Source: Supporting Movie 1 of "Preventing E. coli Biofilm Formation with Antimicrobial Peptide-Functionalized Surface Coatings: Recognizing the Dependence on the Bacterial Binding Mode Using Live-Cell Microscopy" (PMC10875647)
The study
The authors bind E. coli to the floor of a glass microfluidic channel, film single cells without labels, and measure growth, shape and small movements on mannose-coated surfaces, with or without antimicrobial peptides in the medium, and on peptide-coated surfaces.

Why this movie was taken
It belongs to the control condition. It shows wild-type E. coli (K12 MG1655) bound to a mannose-modified surface, to which most E. coli strains bind through type-1 fimbriae. In these controls, plain LB medium without peptide flows over the cells at 37 °C (100 µL/min, about 30 µm/s at 1 µm above the surface). Brightfield, 63x water-immersion objective; no fluorescence is shown. Single panel. The authors filmed at 2 frames per second and give this movie as 25 times real speed, so frames are probably 0.5 s apart (about 1 min in all), but this is not stated for the file. No clock or scale bar; time after binding and flow direction in the image are not given.

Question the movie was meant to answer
What small movements, if any, does a bound cell make about its long axis, and do they differ along its length?

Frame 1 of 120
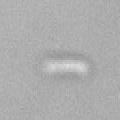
A single E. coli cell is held lying along the mannose-coated floor while LB flows past: its whole length shows as one fairly even refractile rod, about three times longer than wide, rather than the foreshortened spot of a cell standing on one pole. No constriction is resolved at midcell, so there is no sign of late division, though compression could hide a shallow one.

The fimbriae are too thin to see here. From other work, type-1 fimbriae are micrometre-long, coiled FimA rods projecting around the cell, each tipped with FimH, which binds mannose and grips more tightly under tension. The rods can uncoil and recoil, so many together should form a strong but compliant anchorage. Within that slack, thermal agitation, flow drag and perhaps any active flagella could jostle the body. If tethers are unevenly spread, a sparsely held pole should swing more than a firmly held region, which is what tracking points along the axis can test.

The axis is nearly straight, with one pole perhaps bending slightly to the side; a single frame cannot say whether that is shape or displacement. Over about a minute, growth should add only a few percent to length, so quick lateral shifts would reflect attachment mechanics rather than elongation.

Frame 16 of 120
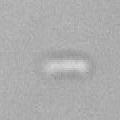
The cell stays held over these 15 frames (about 7 to 8 s if frames are 0.5 s apart) while one pole already swings sideways. This mobile pole lies toward one side around frames 7, 8, 10 and 13, near line in frames 3 and 9, and slightly to the opposite side by frame 16, a range of roughly 3°. Midcell follows in the same direction by about half as much, and the other pole hardly moves. That is how a stiff rod swings about a hold near its quieter pole, and the heading shows no lasting change, so that hold is springy in rotation.

The body also has a slight curve, its ends lying to one side of midcell, which does not measurably change. It is therefore probably fixed cell shape, separate from the swings, and its hollow side is a useful landmark.

My earlier emphasis on uncoiling needs tempering: estimated drag at this flow is below about a piconewton, whereas steady uncoiling of type-1 rods takes about 28 pN [PMC5719983]. Any slack here more likely comes from bending and pivoting of coiled fimbriae.

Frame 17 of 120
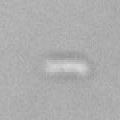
The cell swings its mobile pole toward the hollow side of its slight curve while staying attached. In this single step (about 0.5 s) the body turns by nearly 3°: both long edges near the mobile pole move together, midcell moves the same way by a little over half as much, and the quieter pole moves least. Displacement that shrinks steadily toward one end is what a stiff rod shows when it pivots at or near that end, so the firmest fimbrial hold is probably there.

Growth is too slow to cause this, and sub-piconewton forces should flex a walled, turgid body by only about a nanometre or less by my estimate, so the cell is turning, not bending. Thermal motion against pivoting fimbriae is the likeliest driver; flagellar activity or a tether releasing remains possible, and one step cannot show whether the pole will return.

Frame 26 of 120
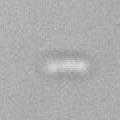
The cell is jiggling within its anchorage rather than coming loose. The pole that swung aside in frame 17 is back in line by frames 19 to 21, leans to the same hollow side again in frame 22, stays close to line in frames 23 to 25, and in frame 26 has swung past line to the opposite, bulging side. Midcell follows each swing by a little over half as much, while the quieter pole hardly moves.

This repeated return, and the overshoot to the other side, weaken the idea that a tether permanently let go. They fit fimbriae acting as a soft rotational spring, with thermal agitation the probable driver. The pivot again lies near the quieter pole.

The two ends lie to the same side of midcell, as in frame 23, because the cell is slightly curved. That curve does not change measurably as the pole swings, so neither bending nor rolling about the long axis is needed.

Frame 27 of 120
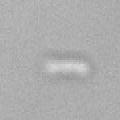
The cell rocks back across its usual heading in one step: the mobile pole swings from the bulging side to the hollow side, turning the body by about 3°, much as in frame 17. Both long edges near this pole move together, midcell moves the same way by roughly two thirds as much, and the quieter pole moves slightly the same way. Attachment is unchanged.

Movement in one direction along the whole body, growing toward the mobile pole, supports a pivot close to the quieter pole and argues against one at midcell, where the two ends would have moved oppositely.

The speed suits thermal agitation. For a micrometre-sized rod held softly enough to swing by a degree or two, I estimate a return time of hundredths of a second to about a tenth, so consecutive frames could catch quite different tilts. Active flagella could also add kicks; this frame pair cannot distinguish the two.

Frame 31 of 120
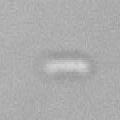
The cell turns back through its usual heading over these frames without losing its hold. The mobile pole still lies toward the hollow side in frames 28 and 29, is in line by frame 30, and sits slightly to the bulging side in frame 31. Midcell goes with it by about half as much; the quieter pole shows no matching shift in either direction, as expected if the body pivots there.

The pace is informative: the return is spread over about 1 to 2 s, not completed in one frame. That is slower than the return time I estimated for a rod on simple springs. Chance thermal steps could produce such a run, but fimbrial bonds letting go and rebinding could also shift the resting position for a second or so. In cocci adhering to glass, such tether exchange goes with jiggling that stays correlated for up to several seconds [PMC5491521]. One swing cannot separate these.

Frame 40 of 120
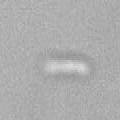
The cell stays anchored while its mobile pole swings several times to both sides. It leans to the hollow side in frame 32, lies on the bulging side in frames 33 and 34, crosses back by frame 35, is on the bulging side again in frame 38, and ends clearly toward the hollow side in frame 40. The extremes span about 3°. Midcell follows the larger swings by about half as much, and the quieter pole moves only slightly, in the same direction where it can be resolved, so the pivot stays near that end.

Several crossings, such as frames 32 to 33 and 34 to 35, fit within one frame step. The slower return before frame 31 may therefore be chance thermal wandering.

Excursions to the two sides are similar in size, as expected of a pole wandering about a resting position between springy restraints. Uneven tethers need not be invoked for a preferred side.

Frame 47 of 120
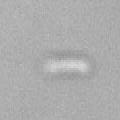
The cell keeps its hold while its mobile pole makes its largest swing so far toward the hollow side. The pole lies close to line in frames 41 to 44, is clearly aside in frame 45 and further out in frame 46, then returns in the single step to frame 47, passing line to the bulging side. That last step turns the body by about 4°. Heading shows no lasting change, so the fimbriae holding the cell still restore it.

A return within about half a second again needs no slow FimH bond exchange; thermal motion against springy tethers is enough, though a brief flagellar push would look the same.

At the last step midcell moves the same way by more than half as much as the mobile pole, and the quieter pole a little, also the same way. My earlier picture of a pivot close to the quieter pole holds: midcell is swung with the body.

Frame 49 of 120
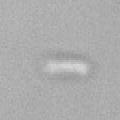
The cell swings its mobile pole out again while its fimbriae keep hold. This pole starts on the bulging side, crosses line in frame 48 and is clearly toward the hollow side by frame 49, about 1 s later, the body having turned by more than 3°. Both long edges near the pole shift the same way. An outward swing so soon after the last return fits repeated thermal wandering to either side against a springy anchorage.

Midcell follows by more than half as much, and the quieter pole moves slightly the same way. This supports a pivot near the quieter pole, as if more or shorter tethers hold it, although the fimbriae remain invisible. The bowed outline at frame 49 is the cell's usual slight curve seen while tilted; its curvature has not measurably changed, so no rolling is needed to explain it.

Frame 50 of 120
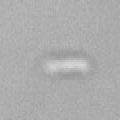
The cell swings its mobile pole right across its usual heading within a single step (about 0.5 s), from the hollow side to its furthest position yet on the bulging side. The body turns by nearly 5°, the mobile end moving by roughly a third of the apparent cell width, while attachment holds. This is not a return to line but the largest reversal so far, and it shows that the anchorage lets this pole move about as far one way as the other.

Midcell moves the same way by about half as much, and the quieter pole moves slightly the same way. A stiff rod pivoting at or just inside the quieter pole would do this; a pivot at midcell would not. Thermal agitation remains the likeliest driver of so fast a swing, with a flagellar kick or a tether changing its grip as alternatives.

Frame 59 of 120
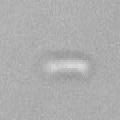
The cell stays anchored but leans to the bulging side throughout this interval. The mobile pole is furthest out in frames 50 and 51, partly relaxes by frame 52, leans out again around frames 55 and 57, and ends only slightly aside in frame 59. It does not cross to the hollow side in any of these ten frames (about 5 s), although it still jiggles by about a degree. Midcell leans with it and the quieter pole hardly moves.

A body shaken thermally against unchanging springs should cross its resting position often, as this one did earlier, so a run this long on one side would be unlikely by chance alone. The resting position itself probably shifted for a few seconds. Fimbrial bonds letting go and rebinding could do that: adhering cocci jiggle on reversibly binding tethers, with correlations lasting up to several seconds [PMC5491521]. A steady push by a flagellum or a slow change in flow is also possible; no tether is visible here.

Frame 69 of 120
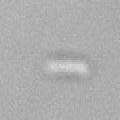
The cell now crosses its usual heading again, its mobile pole wandering to both sides before a sharp swing at the end. The pole leans slightly to the hollow side in frames 60 and 63 and to the bulging side in frames 61, 64 to 66 and 68. In the single step to frame 69 it swings to the hollow side, turning the body by more than 3°, both its long edges displaced the same way. The sustained lean to one side therefore did not last, and the fimbriae keep hold.

Midcell follows the final swing by about half as much and the quieter pole shifts slightly in the same direction, so the cell again behaves as a stiff rod pivoting near that pole, with its curve unchanged. Thermal agitation is sufficient as the driver of a step this fast, and a flagellar kick is not excluded.

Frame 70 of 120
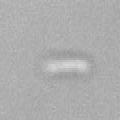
The cell tips back through its usual heading in one step (about 0.5 s), turning by nearly 4°, so the hold that let its mobile pole swing out still restrains it. Both long edges near that pole shift back together by roughly a quarter of a cell width, ending on the bulging side about as far as they had been on the hollow side. Midcell moves the same way by about half as much and the quieter pole slightly the same way, as for a stiff rod pivoting near the quieter pole.

Flow that is truly steady could hold the cell at an offset angle, but would not by itself drive these reversals. Thermal agitation against springy tethers would, and occasional flagellar kicks remain possible.

The two tips do not shift together along the axis, so the movement is a rotation, with no sign that the cell slides lengthwise in its tethers.

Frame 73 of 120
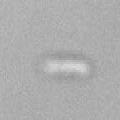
The cell rocks back within its fimbrial tethers, its mobile pole swinging out to the hollow side while attachment holds. The body stays tilted to the bulging side through frame 71 and has begun to return in frame 72. Most of the swing comes in the last step (about 0.5 s), a turn of nearly 3° in which both long edges near this pole move together. Midcell moves the same way by more than half as much, and the quieter pole stays within measuring error of its place, as expected of a stiff rod pivoting there.

A pause of about a second and then a quick tilt suits irregular thermal kicks against a springy anchorage, though a brief flagellar push would look the same. The pole has again visited both sides about equally far, so nothing here requires tethers that favour one side.

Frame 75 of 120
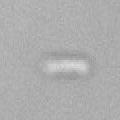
The cell swings its mobile pole back to line in one step (about 0.5 s) while its fimbriae keep their hold. By frame 74 both long edges near this pole have shifted back together, so the end moved rather than narrowed. The excursion seen in frame 73 therefore lasted less than about a second. Such a short stay suits a body fluctuating thermally against a springy anchorage better than a tether letting go and rebinding, though a brief flagellar kick is still possible.

From frame 74 to 75 the body turns by only about half a degree more, toward the bulging side, and the quieter pole stays in place. The faintly bowed outline at frame 75 is the cell's constant slight curve: its curvature is the same as in earlier frames, so it gives no evidence that the cell is rolling.

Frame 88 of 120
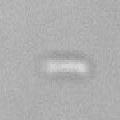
The cell keeps wandering about its usual heading, with no sign over roughly 44 s that its anchorage is failing. Its mobile pole stays slightly toward the bulging side in frames 76 to 78, leans to the hollow side in frames 79 and 80, crosses to the bulging side by frame 83, swings back by frame 84, dips to the bulging side again in frame 87 and is clearly toward the hollow side in frame 88. The swings span about 3°. Repeated excursions to both sides without lasting drift are what thermal agitation against a lasting set of fimbrial tethers should give, although individual FimH bonds could be exchanging unseen.

The quieter pole moves much less than the rest. The slight bow at frame 84 matches the cell's usual curve, and the straighter look of other frames is not a measurable change in shape. A fixed, slightly curved rod pivoting near one end accounts for these frames without rolling.

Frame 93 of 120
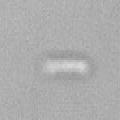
The cell holds a lean toward the hollow side for about 2 s before returning. The mobile pole is out in frame 89, reaches its furthest in frame 90, and comes back stepwise through frames 91 and 92 to lie in line by frame 93. Midcell follows by about half as much and the quieter pole hardly moves, so the body again turns about a point near that pole. Attachment does not change.

This excursion is slower than most, which began or ended within one frame. A chance run of thermal steps could produce it, but so could a brief shift in the resting position, for example by fimbrial bonds exchanging.

The bow visible in frame 91 is the same slight curve the cell shows throughout, with its ends toward the hollow side. Because it does not change as the pole swings, it probably is the cell's own shape, and it is evidence neither for flexing nor for rolling.

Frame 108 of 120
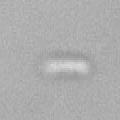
The cell jiggles about its usual position, with its fimbriae still holding after about 54 s. Its mobile pole leans to the bulging side in frame 95, swings to the hollow side in frame 99, crosses back by frame 101, and leans to the bulging side again in frames 103 and 105, the last by nearly 2°. By frame 108 it is in line, as it was in frame 93, so there is no net turn. The path is irregular, as expected of thermal agitation against springy tethers, and midcell follows by a little over half as much while the quieter pole moves least.

The slight curve persists throughout, with both ends toward the hollow side, and its apparent coming and going does not exceed measuring error. A fixed curve carried along by the pivoting body explains the outlines; rolling about the long axis is not detected, although a few degrees of roll would be hard to see.

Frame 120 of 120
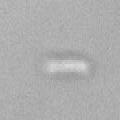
The cell ends the movie still held in its usual position and still swinging. Its mobile pole goes to the bulging side in frames 109 and 111, by nearly 2° each time, leans slightly to the hollow side in frame 113 and more clearly in frame 119, and is close to line in frame 120. The quieter pole stays nearly fixed.

Over about a minute, then, the anchorage did not fail, while the body swung to both sides about a point at or near one pole. Thermal motion against compliant tethers is sufficient, but a flagella-less or killed cell would be needed to exclude active kicks.

The cell also grew: its apparent length rose steadily by about 2% over the movie. If this is all true elongation, it corresponds to a doubling time of roughly half an hour to three quarters of an hour, near the 40 min reported for surface-attached E. coli in another flow experiment [PMC11263347]. A small focus change could contribute, but three independent length thresholds agree on the direction.

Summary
One slightly curved E. coli cell lies along the mannose-coated floor, presumably held by type-1 fimbriae whose FimH tips bind mannose. The fimbriae are too thin to see, so their action is inferred. Assuming 0.5 s per frame, the cell keeps its place and average heading for about 60 s while LB flows past. Within that hold it rocks about a point at or near one pole: the other pole swings to both sides, with a typical deviation of about 1.1° and a full range of 5 to 6°. The largest single step is nearly 5°, between frames 49 and 50; other fast swings occur at frames 16 to 17, 26 to 27, 46 to 47 and 68 to 70. Most swings are forgotten within a frame, but the cell leans to one side throughout frames 50 to 59 and to the other in frames 88 to 92. Apparent length rises by about 2%, consistent with growth, and no division is seen.

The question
Answered for this cell. It makes small, reversible sideways movements that differ strongly along its length. They grow almost linearly from nearly nothing at the quieter pole, through about half at midcell, to a maximum at the mobile pole, where the typical deviation is about 2% of cell length. All parts that measurably move go the same way, so this is a pivot near the quieter pole, not a seesaw about midcell; one such mode accounts for about 96% of the lateral motion. Frames 17, 26 and 27, 46 to 47, 49 to 50 and 69 to 73 show it best. These swings are many times the measuring error, though movement of the quieter pole itself is close to it. One cell cannot show what is typical or identify the driver. For comparison, a cell in the paper's film from the peptide-coated surface swings about four times more in angle, also about one end.

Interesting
First, the cell is held mainly near one pole, so fimbrial grip along the body is probably uneven, perhaps firmest at the upstream end; flow direction in the image is not given. In another flow study, E. coli that kept dividing were attached by one pole and non-dividers by both [PMC11263347], so the combination of one-ended hold and growth here is suggestive. Confidence in the pivot is high, in the cause low. Labelled fimbriae and reversed flow would test it.

Second, the mobile pole favours neither side overall, yet sometimes leans one way for several seconds. Runs this long are unlikely if each frame were independent. Slow exchange of fimbrial bonds could shift the resting position; reversible tethers with correlations of up to several seconds have been proposed for adhering cocci [PMC5491521]. Flagella or slow flow changes could too. Confidence in the slow lean is moderate, in its cause low. The cell's curve, by contrast, stays constant, so neither flexing nor rolling is detected.

Third, if the swings are thermal, 1.1° implies a rotational stiffness of about 10 pN·µm per radian, or roughly 1 pN/µm at the far tip of a 3 µm cell (length assumed, as there is no scale bar; averaging during exposure would make the true value lower). Alignment by the flow alone would, by my estimate, allow swings several times larger, so the fimbriae probably supply most of the restraint. Confidence is low to moderate. Faster filming of killed, flagella-less and paralysed-flagella cells would separate thermal from active motion; adding soluble mannose would test FimH dependence.

